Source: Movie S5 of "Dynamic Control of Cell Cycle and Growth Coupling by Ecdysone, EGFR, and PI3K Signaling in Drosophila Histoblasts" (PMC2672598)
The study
The authors combine genetic clones with live imaging in Drosophila pupae to ask how growth and cell division are controlled in histoblasts, the precursors of the adult abdominal epidermis. Histoblasts lie in small nests surrounded by larval epidermal cells.

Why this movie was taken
It tests a histoblast lacking dp110, the catalytic subunit of PI3K, against wild-type neighbours in the same nest. One homozygous dp110 mutant cell in the anterior dorsal nest was made by mitotic recombination at the blastoderm stage (MARCM) and carries GFP (green). Nuclei carry His2-YFP, a histone marker that also shows condensed chromatin; the caption calls it red, but it looks yellow-orange in the frames. White arrows mark the mutant cell and a wild-type neighbour. Single panel, confocal. The caption gives 1–8 h after puparium formation; the printed clock runs from 0 to 440 min, probably at 5 min intervals. No scale is given. Cell types are not labelled in the frames.

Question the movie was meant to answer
How does a histoblast without PI3K activity behave over this period, compared with its wild-type neighbours?

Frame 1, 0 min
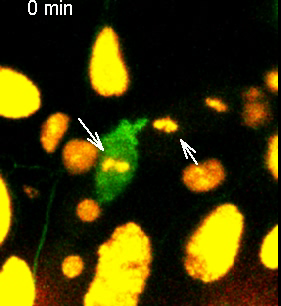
An anterior dorsal histoblast nest has begun to divide, and the cell lacking PI3K catalytic activity is in mitosis together with wild-type cells. The nest consists of small diploid epidermal precursors set among larval epidermal cells, which are probably the owners of the huge, intensely His2-YFP-labelled nuclei, consistent with polyploidy. From other work, histoblasts grow through larval life while held in G2, then around pupariation an ecdysone-driven rise in String/Cdc25 activates Cdk1 and releases them into fast divisions that initially draw on stored mass. PI3K, acting downstream of insulin receptor signalling, promotes growth. Because dp110 was lost at the blastoderm stage, this cell probably passed through larval growth with little PI3K activity, apart from any inherited protein. The experiment therefore asks whether it can enter, complete and repeat division like its neighbours.

Chromatin in the GFP-marked mutant is compacted into a bar across the cell, as in a metaphase plate seen edge-on. The arrowed wild-type cell has a similar plate, and another compact figure lies beyond it, while other small nuclei remain rounded. So PI3K loss has not blocked mitotic entry. Whether it has reduced cell size cannot be judged, because wild-type cell outlines are unlabelled.

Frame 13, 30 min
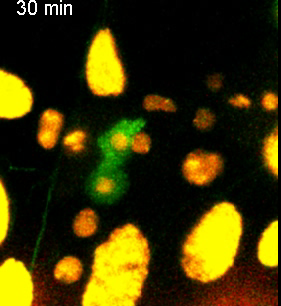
The cell lacking dp110 completes chromosome segregation and is splitting in two on the same schedule as its wild-type neighbour. Its metaphase plate persists for about 10 min, then two compact chromatin masses lie at opposite ends of the cell by 20 min. By 30 min these masses have become rounder, more evenly labelled nuclei, as expected when chromatin decondenses, and the GFP-filled cytoplasm has narrowed to a waist between them. The arrowed wild-type plate also resolves into two nuclei between 10 and 20 min, one now lying against the mutant.

Satisfying the spindle checkpoint, APC/C-driven loss of securin and cyclin B, and actomyosin ring constriction therefore probably need little PI3K activity. The waist suggests advanced cytokinesis, though diffuse GFP cannot show whether abscission is complete.

Divisions across the nest are staggered: the farther plate had already split by 10 min, while the large nucleus beside the mutant has now condensed into an irregular mitotic figure. One division does not test growth; the next cycle will be more informative.

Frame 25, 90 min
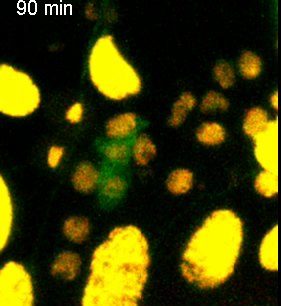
The mutant daughters have entered interphase, while wild-type cells around them continue the staggered first wave of division. Both GFP-marked daughters stay in contact, and their nuclei enlarge modestly and lose histone signal density without recondensing, consistent with chromatin decondensation and perhaps DNA replication. From other work, cyclin E stored during the larval G2 arrest lets histoblasts enter S phase with little or no G1; the frames cannot show this.

The wild-type cell beside the mutant aligns its chromosomes by 40 min and separates them by 50 min, leaving daughters on two sides of the mutant pair. A larger nucleus further off forms a plate at 60 min and splits by 70 min; another follows at 80 and 90 min. The giant larval nuclei never condense.

The arrowed wild-type daughter touching the mutant is also in interphase, so the mutants' quiet hour is no evidence of delay. Its nucleus looks somewhat larger than theirs, possibly a hint of reduced growth, although focal depth could contribute.

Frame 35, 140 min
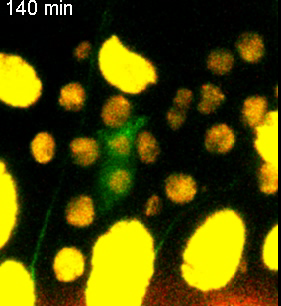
The nest is between mitotic peaks: the wild-type cell that was segregating its chromosomes at 90 min finishes dividing, and after that no small nucleus clearly forms a new plate. Its two compact chromatin masses round up and expand by 100 min, then enlarge more slowly, as expected when nuclear envelopes reform, chromatin decondenses and nuclear import resumes. These cells may already be replicating DNA, which the histone label cannot show.

The dp110 mutant daughters also stay in interphase, still touching, and their nuclei do not enlarge consistently. Several wild-type nuclei nearby become rounder and larger. Even the wild-type daughters born around 90 min now have somewhat larger nuclei than the mutants, which divided about an hour earlier. Time since division therefore does not explain the difference, strengthening the hint of reduced growth without PI3K, although focal depth remains a caveat. Delay is still unproven, because the wild-type daughter touching the mutants has not divided again either.

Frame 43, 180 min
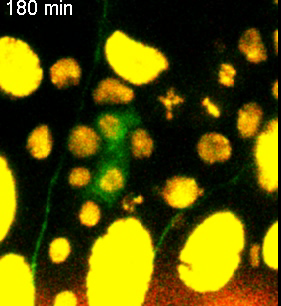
A new wave of mitosis passes through the wild-type part of the nest, while the dp110 mutant daughters stay in interphase. Two wild-type cells toward the larval cells condense chromatin by 155 min, form compact plates by 160–165 min and separate into four small nuclei by 170–175 min, one beside the lower mutant daughter. Two adjacent nuclei farther away condense by 175 min, and one resembles an aligned plate at 180 min while the other stays scattered. The scattered one is probably the sister of the wild-type nucleus touching the mutants, so this would be its second division.

During mitosis a faint histone haze fills the wild-type cells, probably YFP-histone released by nuclear envelope breakdown. It outlines large rounded cells.

The mutant nuclei enlarge noticeably, by about a third to a half in area since 140 min, as expected if they are completing interphase. They now roughly match the touching wild-type nucleus, although most other interphase wild-type nuclei are larger, so the evidence for poor growth is mixed. The mutants have been undivided for about 160 min, but the touching wild-type nucleus has not condensed either, so delay remains unproven.

A second GFP-filled cell slips past at 165–175 min and is gone by 180 min. It is not a clone member, and its speed suggests a migrating cell, possibly a hemocyte.

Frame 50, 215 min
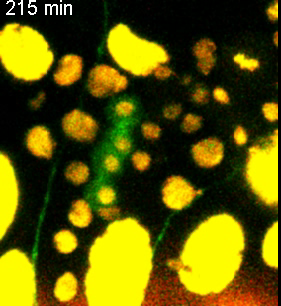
The cells lacking dp110 complete their second division in step with wild-type neighbours, so PI3K loss has caused no obvious delay. Both mutant chromatin sets form plates by 200 min and segregate by 210 min, giving four GFP-marked nuclei that are rounding up by 215 min. Roughly 190 min separates their two anaphases. The wild-type cell touching them condenses by 190 min and splits by 205 min, at nearly the same interval since division, and several other wild-type cells also divide.

This fits known early histoblast cycles driven by Cdk1 activation and stored mass, which could make current PI3K-dependent growth dispensable. The four mutant cells occupy about the same GFP area as the two before, suggesting division with little growth, though a single plane cannot give volume.

The second arrowed wild-type cell keeps scattered chromosomes until 205 min, then separates them with trailing chromatin. Attachment errors probably prolonged its spindle checkpoint, so mitotic length varies even with PI3K.

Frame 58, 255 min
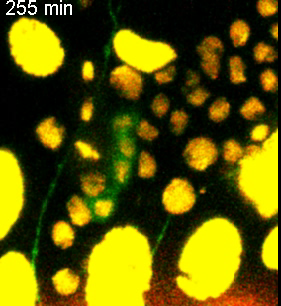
The four cells lacking dp110 are back in interphase while wild-type neighbours continue to divide. Forty-five minutes after anaphase, the mutant nuclei have lost their compact shape and become flatter or elongated, with only modest enlargement. The two wild-type daughters of the touching neighbour, born only about 5 min earlier, now have nuclei roughly 1.5 times larger in area. This near age-matched comparison strengthens the case for poor growth without PI3K, although focus could contribute. The GFP signal dims, but once that is allowed for the row keeps about the same footprint it had when the four cells formed, so the clone has neither clearly expanded nor shrunk.

Two large wild-type nuclei on the other side of the clone enter mitosis. One, born around 85 min, condenses by 235 min, has an irregular chromosome mass at 240 min, a plate at 250 min and separated chromatids at 255 min, about 170 min after its birth. The cell nearer the mutants, born at 50 min, follows with a compact, tilted chromosome figure at 255 min, already about 205 min after its birth. Wild-type cycles in this nest therefore vary in length. Farther away, wild-type daughters that separated around 220 min decondense and enlarge. The mutants' pause is still too short to indicate delay.

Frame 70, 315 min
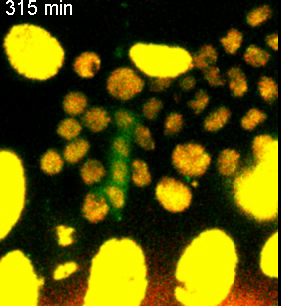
Wild-type histoblasts on one flank of the clone keep multiplying while the four cells lacking dp110 rest in interphase. Three neighbouring wild-type mothers become six daughters: the pair in anaphase at 255 min reforms nuclei, the tilted plate has split by 265 min, and a third cell aligns at 265 min and segregates by 275 min. Near the larval cells, two more wild-type nuclei condense by 305 min and reach compact mitotic figures by 315 min, again nearly together.

All six newborn wild-type nuclei are already larger than the mutant nuclei, born at least 45 min earlier, and the GFP row remains thin. This supports poor growth, although wild-type nuclei on the other flank exceed the mutants only slightly. About 105 min after anaphase, the mutants are not yet late by their previous 190 min cycle.

GFP-positive processes, probably neurites, fade to scattered dots after 285 min, possibly through metamorphic pruning, although focus could contribute.

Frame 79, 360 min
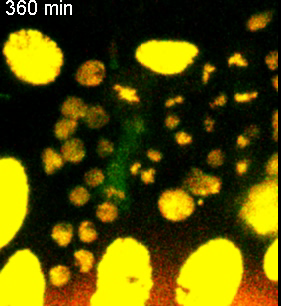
Wild-type histoblasts on both flanks of the clone enter another mitotic wave, while the cells lacking dp110 show no clear division. The pair near the larval cells segregates by 320 min and yields four nuclei by 325–330 min. Two cells against the clone, born at 170 min, condense by 330 min and split by 335 and 345 min. On the opposite flank, many cells condense almost together, and several plates and segregating sets are present at 360 min. They include both daughters of the wild-type neighbour that divided in step with the mutants: one has split by about 360 min, some 155 min after its birth, and the other holds condensed, aligning chromosomes. Such clustering suggests shared division timing or a tissue-wide trigger.

An unusually large wild-type nucleus at the clone's tip condenses by 350 min. Born at 50 min, it has waited about 300 min and enlarged by roughly half since 90 min, so a wild-type histoblast can pass a long interphase while its nucleus grows.

About 150 min after anaphase, the mutants are falling behind their closest wild-type counterparts, although their own previous cycle took 190 min. Their histone signal fades from 345 min, probably through movement out of focus, so the lowest nucleus's patchy arc could be early condensation or a grazing section.

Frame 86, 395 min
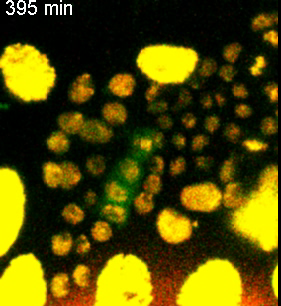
Wild-type histoblasts on one flank of the clone complete their clustered mitotic wave, while the four cells lacking dp110 remain undivided. The second daughter of the wild-type neighbour splits by 370 min, about 165 min after its birth. Most plates and segregating sets around it are also resolved by then, and become a crowd of small interphase nuclei by 380 min. Two stragglers at the nest edge reach compact mitotic figures by 395 min. The large mother near a larval nucleus splits by 365 min, and both daughters keep large nuclei, as expected if they inherited ample mass.

All four mutant nuclei return to view, so the earlier fading was probably focal and the lowest nucleus's patchy arc was not early mitosis. They now look similar to, or larger than, many newborn wild-type nuclei. These wild-type cells may also be dividing faster than they grow, which weakens nuclear size alone as evidence for poor mutant growth.

At about 185 min after anaphase, the mutants are reaching their own previous cycle length but have outlasted both of the neighbour's daughters, born within about 5 min of them. That is a lag against this lineage, not against every wild-type cell, because some others took 190 min or longer. The bright patch in the farthest nucleus could be early condensation or overlap.

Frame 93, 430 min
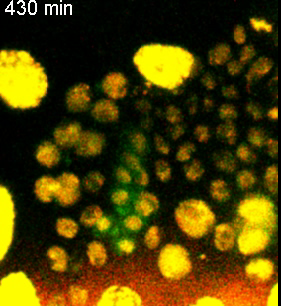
The four cells lacking dp110 carry out their third division, so they still cycle without PI3K's catalytic subunit. Mitosis passes along the row: the farthest cell, whose bright patch was indeed early condensation, forms a plate at 400 min and splits by 405 min. The next divides by 415 min and the third by 420 min, while the lowest still holds a plate that splits by 425 min. By 430 min about eight GFP-marked nuclei are reforming.

The interval since the second anaphase is about 195–215 min, close to the mutants' previous 190 min. The daughters of the wild-type neighbour, born within about 5 min of the mutants, took only 155–165 min, so this cycle is 30–60 min longer than theirs. Losing PI3K might slow the approach to mitosis once stored mass runs down, but other wild-type cells here took 190–210 min or longer, so one clone cannot assign the delay to the mutation.

This staggering of about 20 min contrasts with the near-synchronous second division, probably because small differences in Cdk1 activation accumulate. The newborn nuclei are small and the clone widens into a cluster. From other work, total histoblast volume stays constant through the three early cleavage divisions (PMC8967408), so wild-type cells shrink too, and one dim GFP outline cannot measure mutant growth.

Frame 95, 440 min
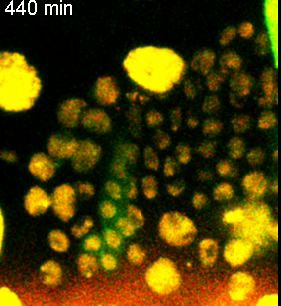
The progeny of the cell lacking dp110 leave their third mitosis and return to interphase as a cluster of about eight still-touching cells. The newborn nuclei lose their compact brightness and enlarge slightly, consistent with chromatin decondensation and envelope reformation. They approach the size of the crowded wild-type nuclei on one flank but remain smaller than those on the other, which have not divided recently. Overlap with a wild-type nucleus makes the exact count uncertain. A wild-type plate at the nest edge segregates by 435 min, and its daughters round up by 440 min.

Over this recording, the mutant lineage has gone from one cell to about eight, with intervals of roughly 190 and 195–215 min between anaphases, without an obvious failure. PI3K activity therefore appears dispensable for these early divisions, probably because the cells spend stored mass. Timing is less settled: the first interval equals that of the touching wild-type lineage, but the second is 30–60 min longer. It still falls inside the broad range of wild-type cycles in this nest, so one clone cannot show whether PI3K loss caused the lag. Small nuclei hint at reduced growth but cannot measure it, and later growth-dependent cycles are not tested.

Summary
Early histoblasts run a fast reductive programme: cells that, from other work, paused in G2 through larval life (PMC4538364) now divide repeatedly, probably driven by Cdk1 activation and spending stored mass. At 0 min the cell lacking dp110 is in metaphase beside a wild-type cell at the same stage, and both segregate by about 20 min. After a long interphase, the two mutant daughters divide together at about 210 min, and the touching wild-type cell at about 205 min. Wild-type cells divide in staggered groups throughout, including a clustered wave on one flank at 345–370 min, which takes in both daughters of that neighbour. The four mutant cells divide later, one after another, at about 405–425 min, leaving eight or so still-touching cells at 440 min. On the flank that divides most, wild-type nuclei become smaller and more crowded, as expected if division outpaces growth. The huge larval nuclei never enter mitosis.

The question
A histoblast without dp110 enters, completes and repeats mitosis: metaphase at 0 min, four cells by 215 min and about eight by 430–440 min. The first interval, about 190 min, matches the arrowed neighbour's. The second does not: the neighbour's daughters, born at 205 min, split at about 360 and 370 min (155–165 min), whereas the mutants took 195–215 min. This is a real lag against the closest wild-type lineage, but other wild-type cells here cycled in 150 to 315 min, so it cannot be pinned on the mutation. In the study's companion movie, cells expressing PTEN, which opposes PI3K, divide at about 25–35, 160–175 and 285–305 min, no later than their neighbours, which also argues against a strong requirement. Mutant nuclei were often smaller (140, 255 min) but matched the touching neighbour at 180 min and newborn wild-type nuclei at 395 min. Whether the clone's GFP area grows by 440 min depends on how the dimming edge is drawn. The movie therefore answers clearly for ability to divide, partly for timing, and poorly for growth.

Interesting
1. Wild-type cells on the two flanks differ: one flank divides nearly together around 360 min and has smaller, more crowded nuclei at 440 min, while a group born at 255–275 min on the other has not divided again. Local signals, starting size or ancestry could set this. The difference is fairly clear; its cause is unknown. Lineage tracking with a membrane marker and a Cdk1 or FUCCI reporter would test it.

2. Mutant divisions go from near-synchronous (about 210 min) to sequential along the row (405–425 min). Accumulating variation in Cdk1 activation, or unequal inheritance of mass, could explain it. The timing is clear, but this is one clone. Many mutant and wild-type clones should be compared, with cell volumes measured.

3. Some wild-type cells grow instead of dividing. The two daughters of a cell that split at 65 min never divide again in the remaining 375 min; their nuclei roughly double in area between 90 and 180 min, then stay large. A daughter born at 50 min also enlarges and divides only at about 365 min. These could be cells held in G2, endocycling cells or another cell type. The tracking is good, but the cause is unknown. Lineage markers, EdU and DNA content would distinguish these.

